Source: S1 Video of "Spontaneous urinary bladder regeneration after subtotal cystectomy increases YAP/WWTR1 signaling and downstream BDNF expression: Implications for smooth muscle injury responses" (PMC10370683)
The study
The authors study YAP/WWTR1 signalling and its downstream targets in bladder repair, using rat surgery models, ex vivo mouse bladders and scratch wounds in cultured human bladder smooth muscle cells.

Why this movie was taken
It belongs to the cell culture scratch assay. Confluent human bladder smooth muscle cells were serum-starved for 24 h, scratched with a 10 µL pipette tip, washed, and kept in medium with 0.1% serum, with vehicle or verteporfin (0.1 µM in the paper), a drug that inhibits YAP/WWTR1 by holding it in the cytoplasm. The caption says fluorescent time-lapse on a spinning disk confocal, but the frames look like grey transmitted light with no colour marker; the methods say light microscopy. The first and last frames show different fields, with the cell-free area on opposite sides, so the file probably joins more than one clip; no treatment label is visible in these frames, so which is vehicle or verteporfin is unsure. The methods give imaging over 18 h; frame interval not stated. A scale bar in the first frame seems to read 44 µm.

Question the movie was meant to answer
How do the cells at the scratch edge behave over time, with vehicle or with verteporfin?

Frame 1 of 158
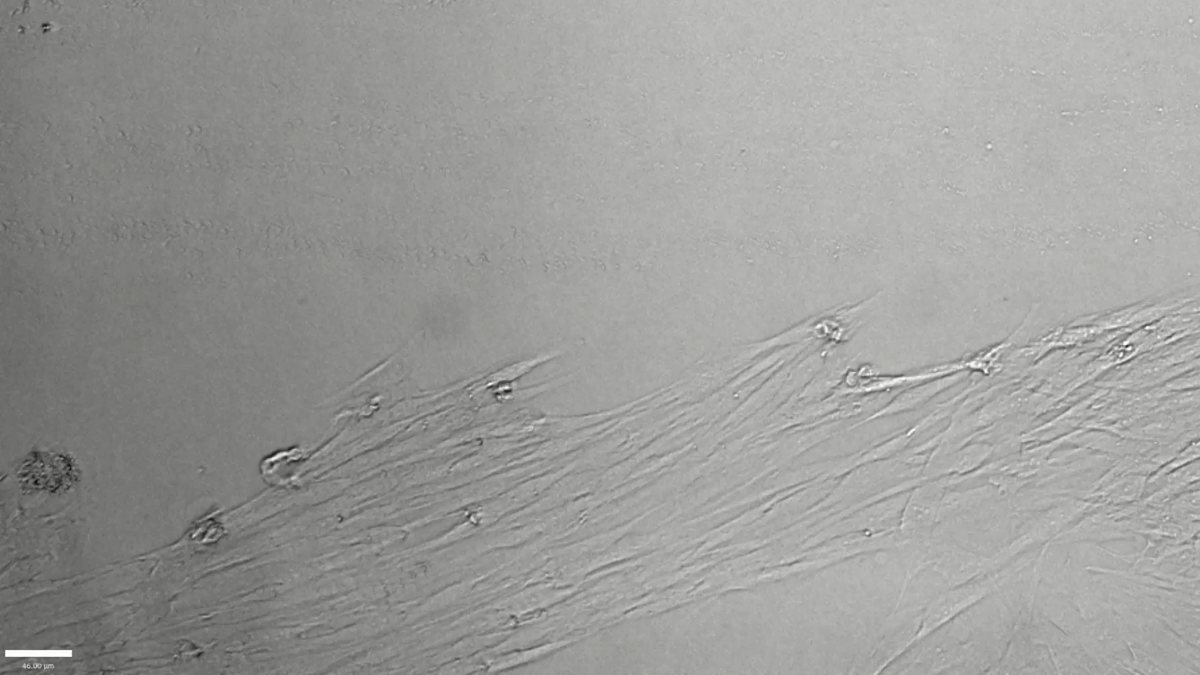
Human bladder smooth muscle cells border a freshly scratched, cell-free space, and the assay asks whether they can crawl into it. In the bladder wall such cells contract and help rebuild muscle after injury. A cell that loses its neighbours normally extends actin-driven protrusions into the gap, grips the substrate through integrin adhesions, and pulls its body forward with actomyosin. In other systems, spreading and tension also send YAP/WWTR1 into the nucleus, where they act with TEAD factors on genes for matrix, adhesion and growth. Verteporfin should keep them out and so test whether repair needs them. The 0.1% serum limits division, so filling would depend mostly on migration.

At this moment the sheet looks early in its response. The cells are long, thin spindles packed in parallel and lying at a shallow angle to the edge, the usual order of confluent smooth muscle. A few margin cells reach slender, tapered tips into the gap, but no broad lamellipodia are evident and no cell has crossed it. Rounded, refractile bodies along the margin are probably cells torn or partly detached by the tip, although contracted or dividing cells could look similar. Faint tracks on the bare surface may be scrape marks or residual matrix. Treatment and nuclear YAP cannot be read here.

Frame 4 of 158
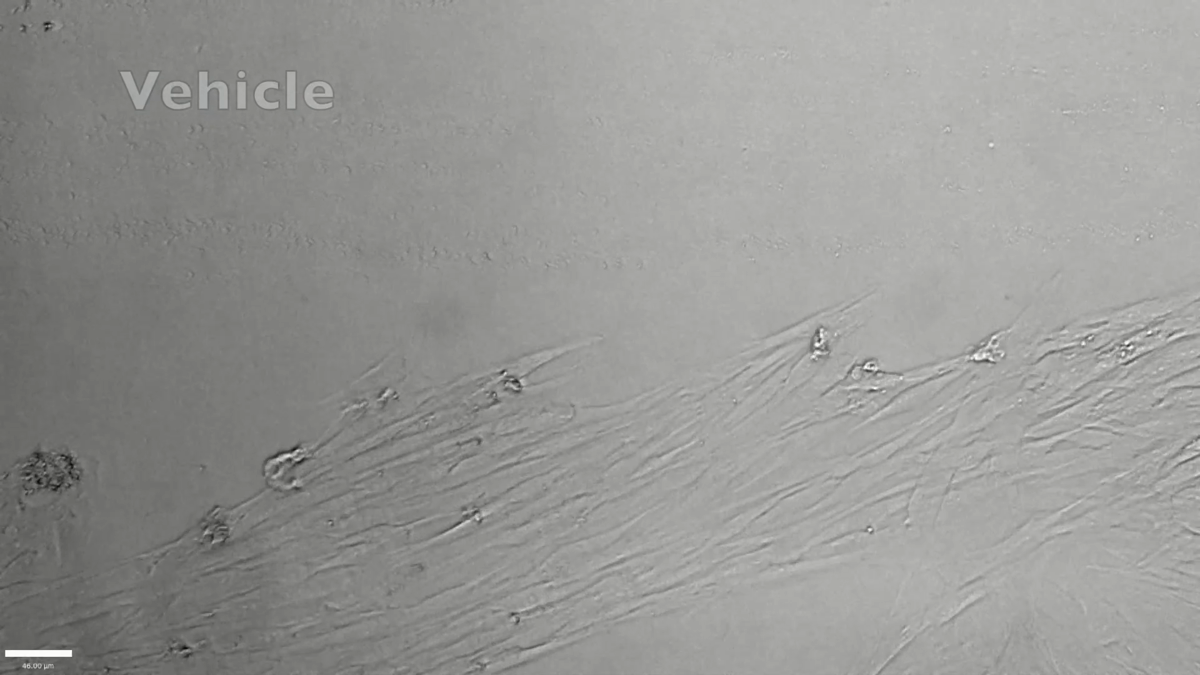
These cells are the vehicle controls, since a label now names the treatment that my first note could not read. Their YAP/WWTR1 should therefore be free of verteporfin, though its location still cannot be seen. The margin cells are starting to explore the gap: one spindle has pushed its tapered tip roughly 20-30 µm farther along its own long axis, and a thin process near the far end of the edge has also lengthened. Actin polymerisation at the tip, stabilised by new integrin adhesions, probably drives this.

A thick, refractile strand along the margin has lost much of its sharp relief, but the sheet around it softens by a similar fraction over the same frames. A change in focus or image quality therefore explains the fading at least as well as a cell flattening back onto the substrate. A rounded body beside the strand shifts slightly, perhaps as an adhesion lets go. The sheet behind keeps its parallel order, and its edge has barely advanced, so protrusion is preceding movement of the cell bodies.

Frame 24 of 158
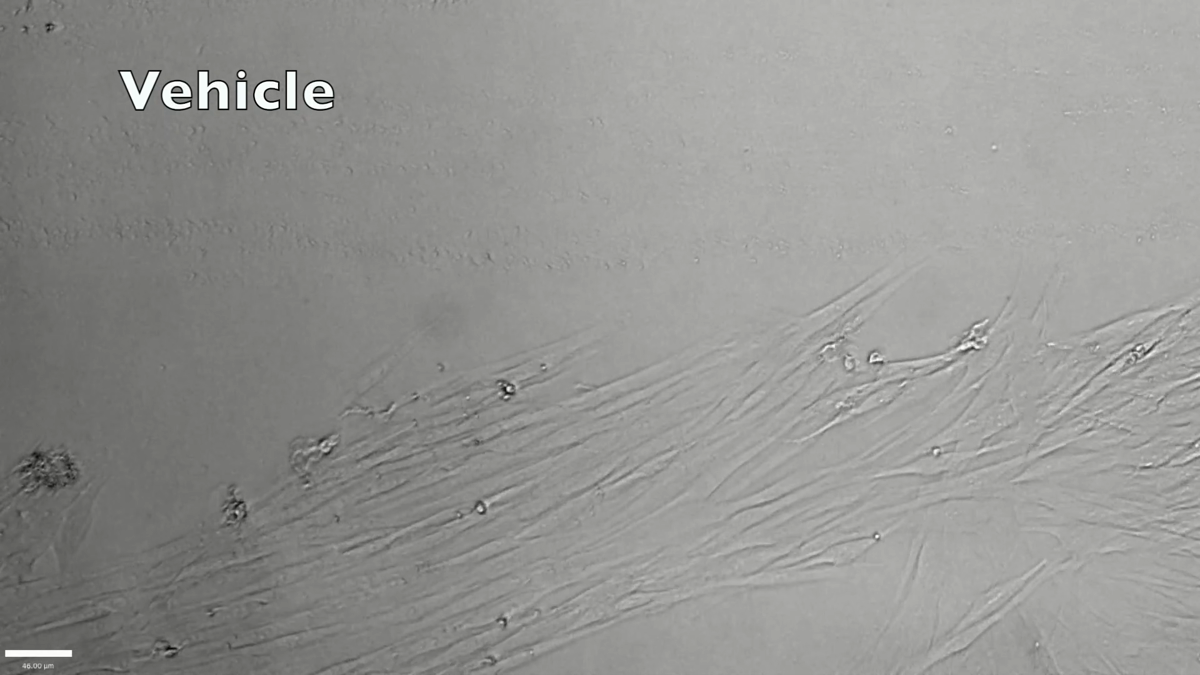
The vehicle cells have moved from probing to crawling, with their bodies now following their tips. The leading spindle group has pushed its tips another 50-60 µm or so into the gap, and cells have filled a shallow notch in the margin behind it. They advance mainly along their own long axes, so the front moves as slanted bundles rather than a flat sheet. Probably actin growth and new adhesions hold each tip while actomyosin draws the body up. Toward the far end, thin processes now point more steeply into the gap, so some cells are turning toward free space.

One margin process lengthens, then becomes fainter and broader, suggesting a thin spreading protrusion. The large rounded body crumples and shifts about 20 µm along the edge without clearly spreading, which favours a damaged cell or remnant carried by its neighbours over a recovering one. Behind the front, spindles separate more visibly beside a sparse patch, perhaps because forward pulling loosens the sheet. Most of the gap remains empty.

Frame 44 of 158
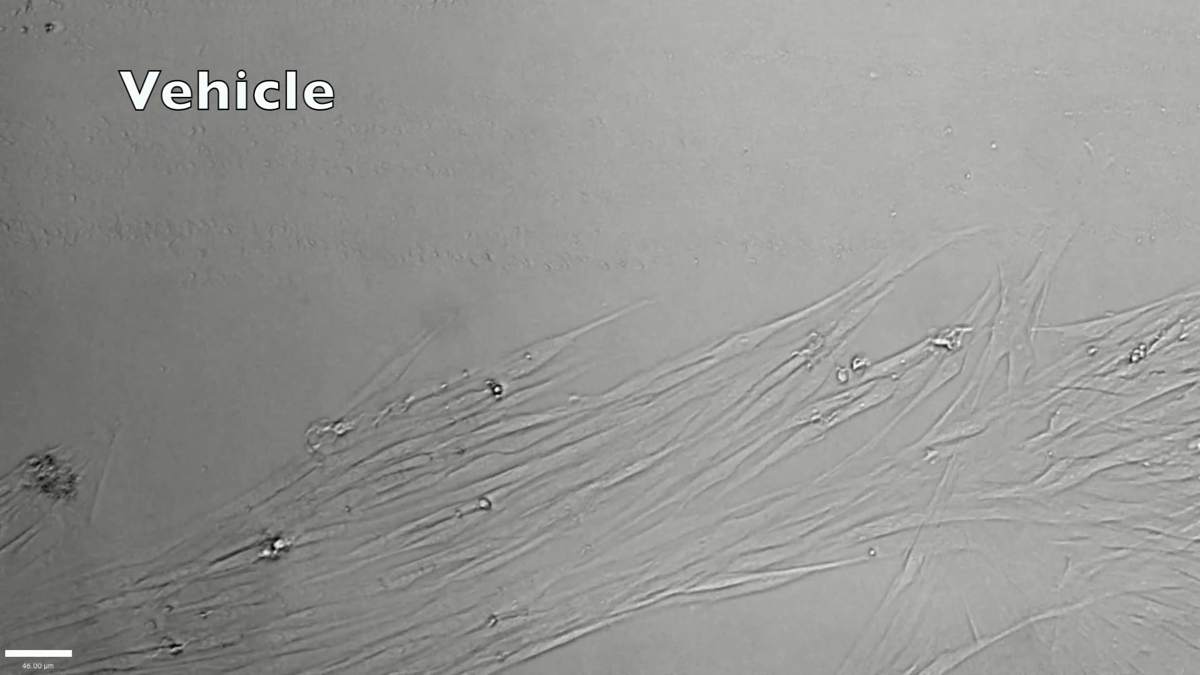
The vehicle cells keep crawling, and more of the margin now takes part. Spindles in the middle of the edge push their tips about 30-50 µm farther, while the leading bundle gains roughly 30-40 µm along its axis. Toward the far end, a cell with several processes has moved out steeply between its neighbours, so free space is probably overriding the sheet's parallel alignment in places.

At the near end, a cell beside the dark clump unfolds a broad, faint lamella into the gap, led by its corner. Its outer border then straightens into a taut line that could be mistaken for a thin spindle. Probably adhesions pin the border at both ends while actomyosin tension pulls it straight between them.

A rounded body at the edge compacts and moves about 40 µm along the margin and back into the sheet as cells advance beyond it. This fits a remnant carried on cell surfaces, perhaps by rearward actin flow, though a contracting cell is possible. The sparse patch behind has widened, supporting loosening as cells move forward; no division is evident.

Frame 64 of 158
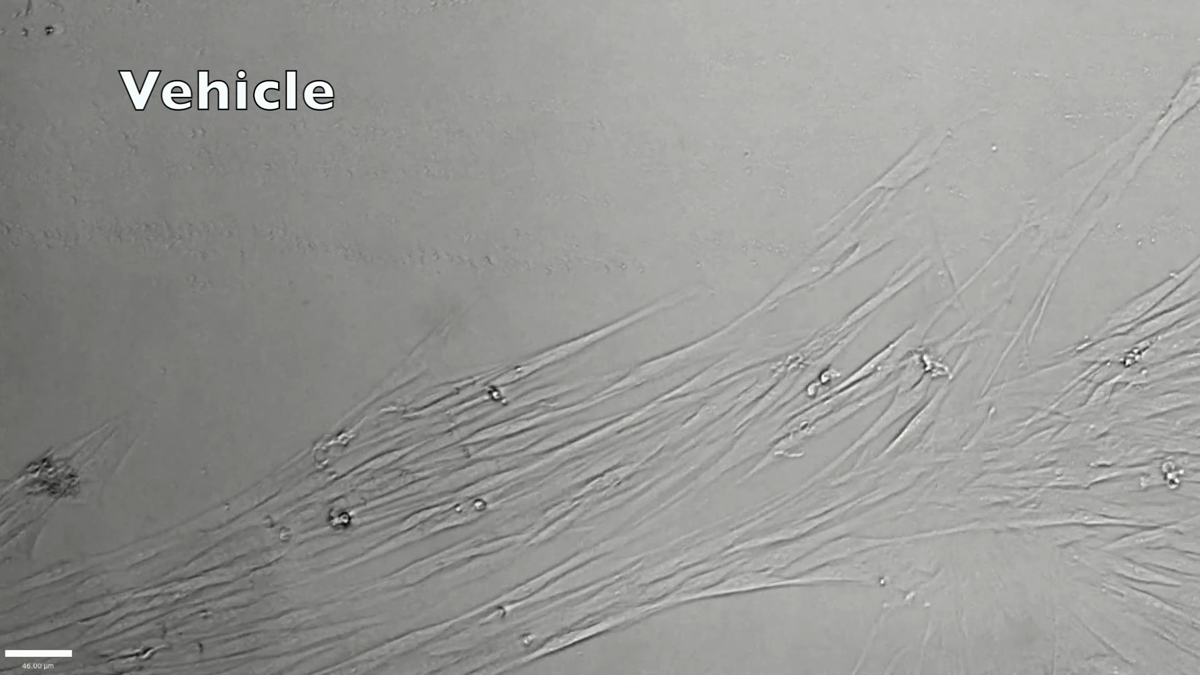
The vehicle cells have gone from crawling in bundles to sending individual cells well ahead. The far-end cell that carried several processes spreads a broad front and then becomes one long spindle: its tip runs about 130 µm or more to the field edge, and its wider, granular body follows by roughly 110 µm, trailing a thin tail. Probably one protrusion dominates, concentrating actin growth at that end while adhesions at the other end let go. The win is not complete, because a long, curved side process sweeps out behind the front from about frame 52.

In the leading bundle, a shallow process is lost first. New tips then push out more steeply, gaining roughly 80 µm, which strengthens the earlier idea that free space is overriding sheet alignment. The front is uneven, though: a mid-edge spindle gains about 40 µm, while a thin process nearer the clump holds its tip almost still.

The rounded body that had slipped into the sheet now travels about 50 µm forward along the aligned cells. It is probably carried by them, so rearward flow alone cannot explain its path. Deeper at the far end, a round, refractile body appears abruptly at frame 54 and breaks into lobes without splitting in two or respreading, probably a cell rounding and blebbing. A process crossing the sparse patch disappears, consistent with cells withdrawing or moving away.

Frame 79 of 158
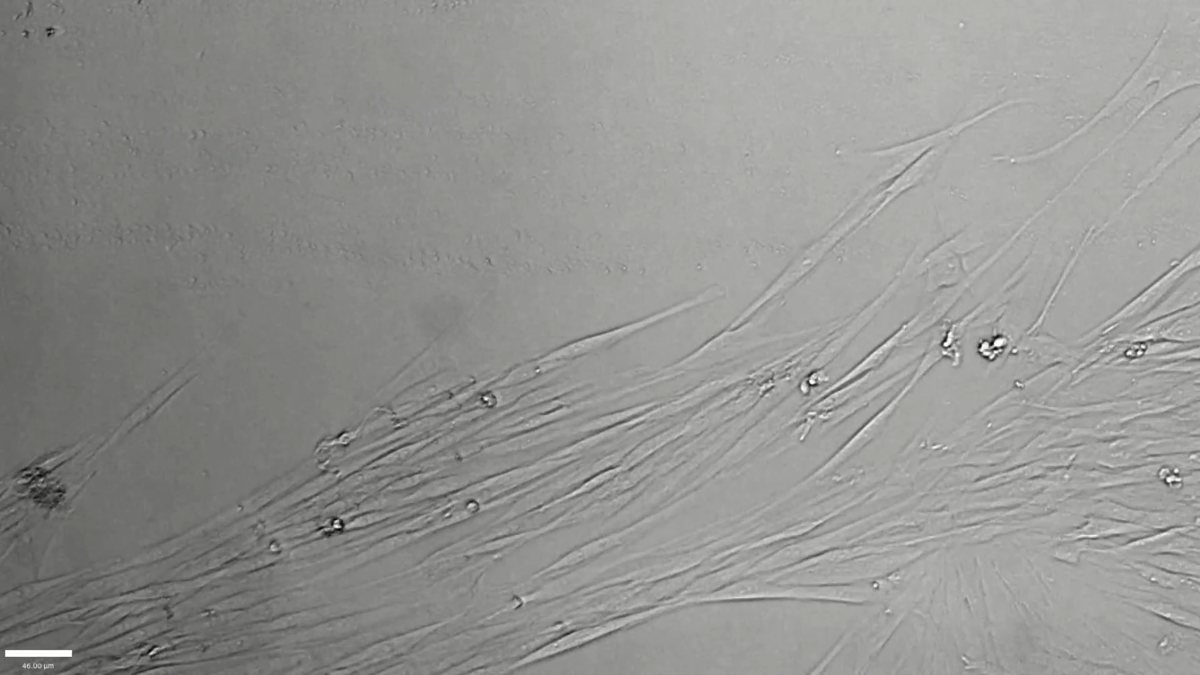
The leading vehicle cells keep advancing, and the foremost one then spreads sideways. The foremost spindle of the leading bundle first drives its pointed tip about another 75 µm into the gap by frame 72. From frame 75 a second arm grows back out from its front within a few frames, so the cell ends in a crosspiece about 140 µm wide while its body hardly moves. The curved side process near the far-end cell, already present before, lengthens by about 40 µm toward this leader. Probably actin growth has split between competing protrusions, as when a cell with no neighbour to guide it chooses a new heading; the arcs could also edge broad lamellae too thin to see.

Elsewhere, the cell beside the dark clump draws its broad lamella into a slim process that gains about 40 µm, but the mid-edge spindle has nearly stalled, so progress remains cell by cell.

Behind the leaders, a lobed refractile body appears at frame 75 just where a short spindle had lain, and the spindle is gone. It is most likely that cell rounding up and blebbing, perhaps dying in the low serum; it does not divide in view. The sheet there is sparser, and much of the gap is still open.

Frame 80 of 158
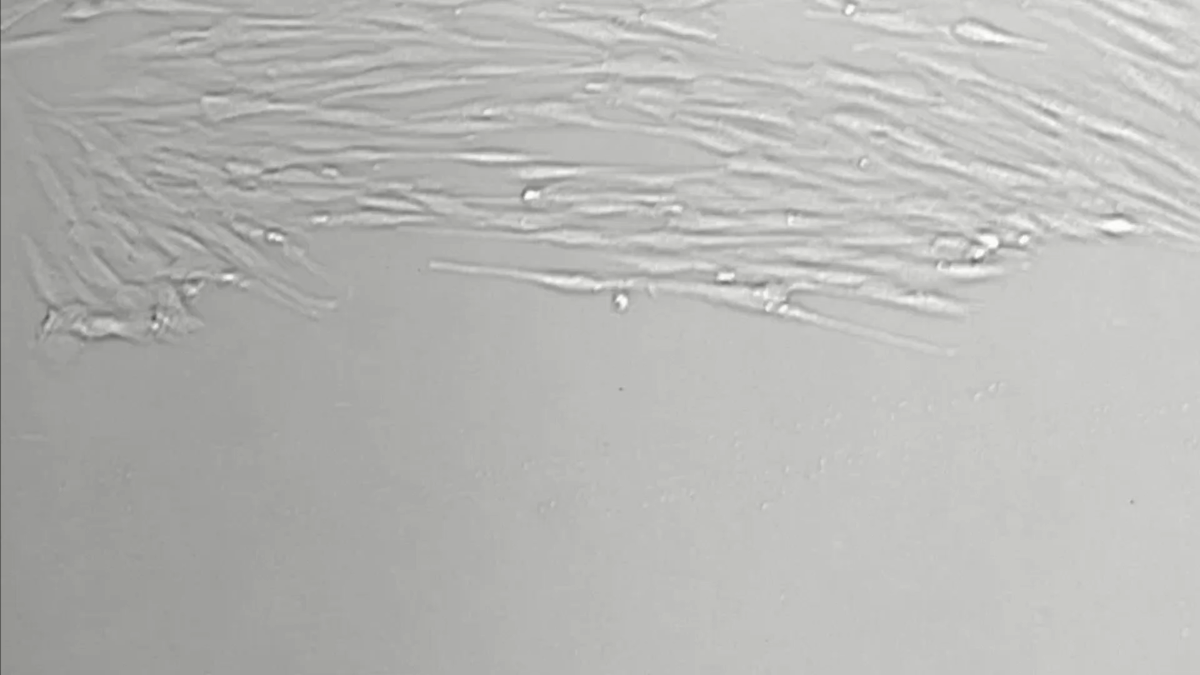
The vehicle cells have not retracted: the movie has cut to a different culture, whose cells look newly scratched and have yet to invade the gap. With vehicle already shown, this is probably the verteporfin clip, but no label confirms it here. If so, YAP/WWTR1 should be held in the cytoplasm, which this contrast cannot show.

Most of these cells are attached, slender spindles, so there is no sign of gross toxicity at the outset. Along most of the margin they lie nearly parallel to the edge, and a few border spindles are partly separated from the sheet. Crawling along their own axes would therefore carry them beside the gap rather than across it, a starting difference that could slow closure whatever the drug does. At one end, cells point more steeply outward but finish in a crumpled, refractile strip, probably sheet folded or torn by the tip. Small gaps already lie between cells behind the edge, so later gaps need not mean forward pulling.

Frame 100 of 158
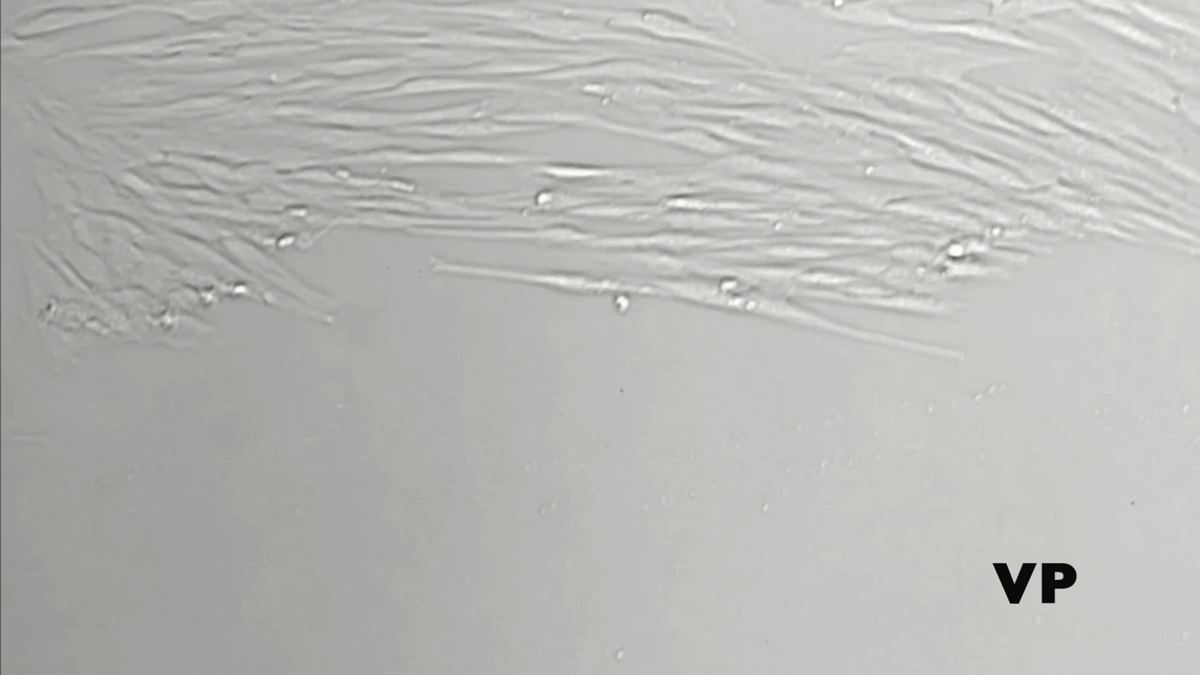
These are verteporfin-treated cells, as the VP label now confirms, and they stay attached but make almost no headway into the gap. The outermost spindle holds both tips nearly in place while one process becomes better defined. Its adhesions therefore seem to persist without the tip growth and rear release that move a cell body. Vehicle tips had gained tens of micrometres over a similar number of frames, although the edge-parallel alignment here and possible differences in frame interval prevent blaming the drug alone.

At the torn end, a paired process with a faint fringe narrows to one pointed tip, so local protrusion is offset by retraction. The crumpled strip becomes lower and more granular, perhaps partly flattening, perhaps breaking down; neither produces clear advance.

Inside the sheet, some spindles shift or turn refractile, so the culture is not frozen. Reduced YAP/WWTR1-dependent adhesion or cytoskeletal gene expression could limit invasion, but an early response or off-target drug effect is possible.

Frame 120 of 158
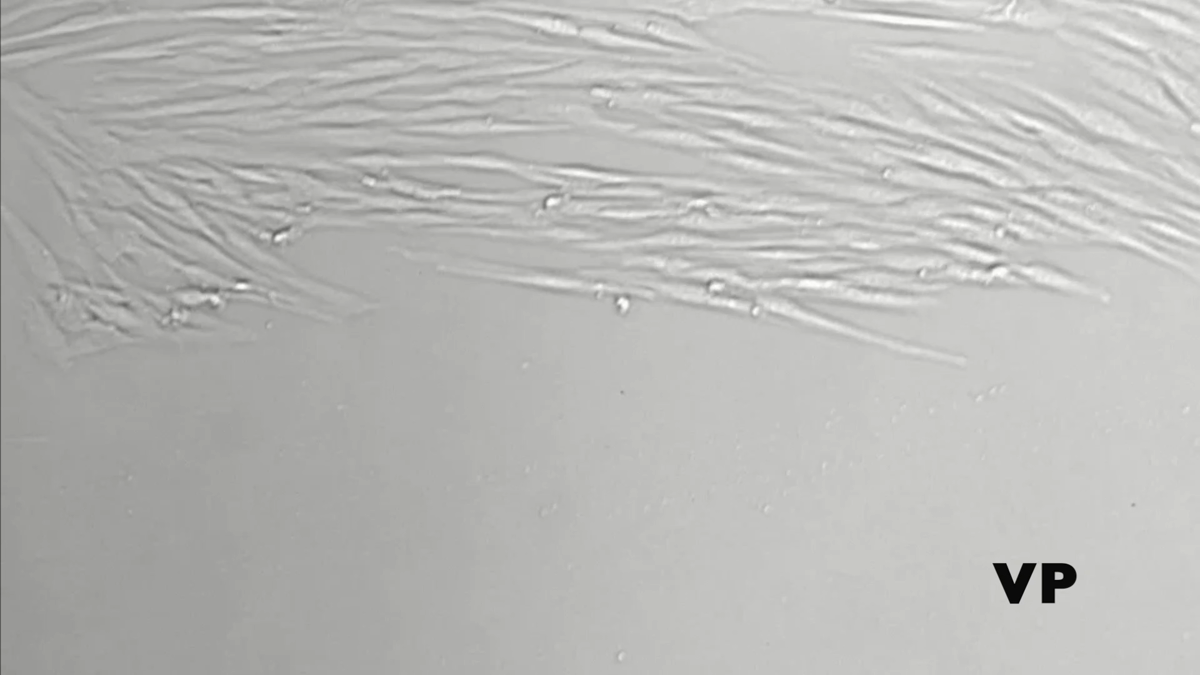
Verteporfin-treated cells can still protrude, and at least one can divide, so neither motility nor the cell cycle is abolished. Deep in the sheet, a broad spindle draws in and rounds up at frames 113-114, splits into two bright, round bodies at 115, and the two daughters respread back to back by about frame 120, tapering away from each other along the sheet's axis. This is the usual course of mitosis in an adherent cell: it loosens its grip, rounds, cleaves and rebuilds adhesions. A single division says nothing about rate, but it argues against general toxicity even in low serum.

At the edge, a tapered spindle pushes out from beside a compact, refractile body and lengthens steadily past the margin; whether that body is part of the cell or a remnant is not clear yet. The process runs obliquely along the cells' shared axis, so it crosses little of the gap.

At the torn end, thin fringes and a longer tip now reach outward from the crumpled strip, favouring flattening over breakdown. The outermost spindle still holds its gap-side tip, while a faint process grows at its other end: protrusion with little body movement so far. The gap remains almost entirely open.

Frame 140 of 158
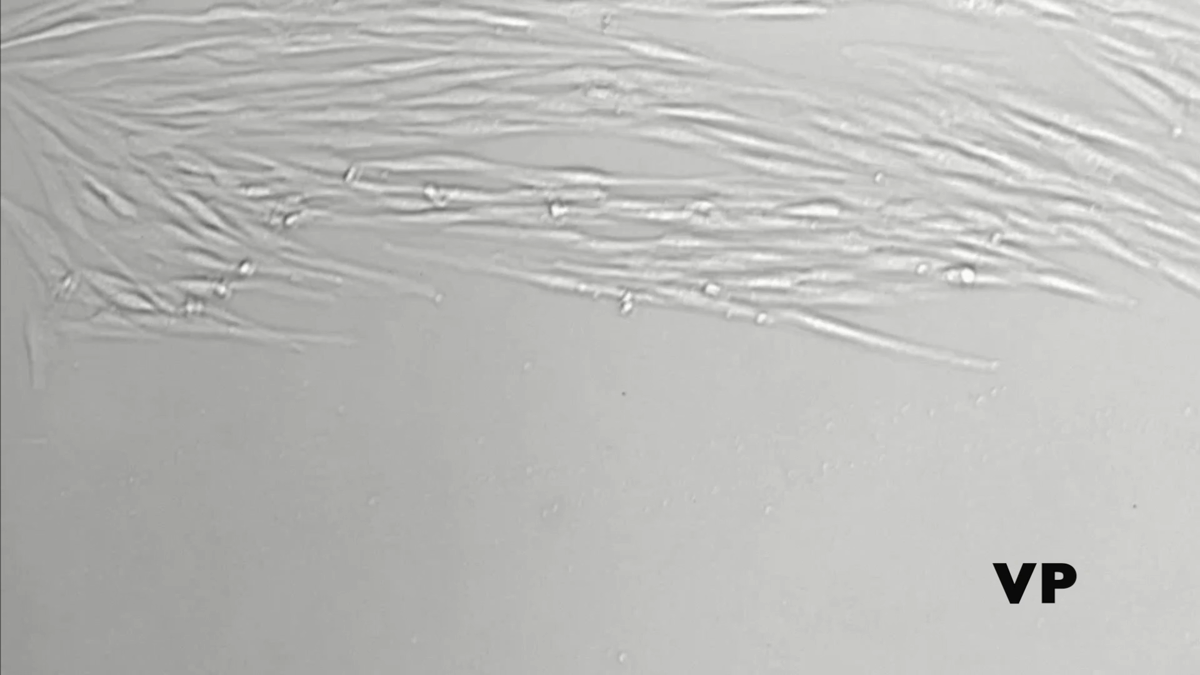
Verteporfin-treated cells are now moving more actively, so the drug has abolished neither protrusion nor slow crawling. At the torn end, as the crumpled strip resolves into separate spindles, one slim process lengthens steadily throughout and the tip of a neighbour above it advances about half as far. Probably growing actin and fresh integrin adhesions respread these cells. The thin fringe at the corner also gives way to a process pointing almost straight into the gap, the steepest heading so far in this culture.

The outermost spindle first holds its tip, then creeps forward about a third as far as that slim process. Its thick body slides into the gap-side process by nearly the same distance, while a trailing extension at the other end of the edge thins and shortens. That pattern suggests traction and rear release, only slow. Most extension still runs along the edge, so little space is filled.

The compact body at the margin rounds up and drops back as the tapered spindle moves ahead without it, so it is probably a separate contracting cell or a remnant. Deep in the sheet, the two daughters of the earlier division glide apart along the sheet's axis, another sign that bodies can move.

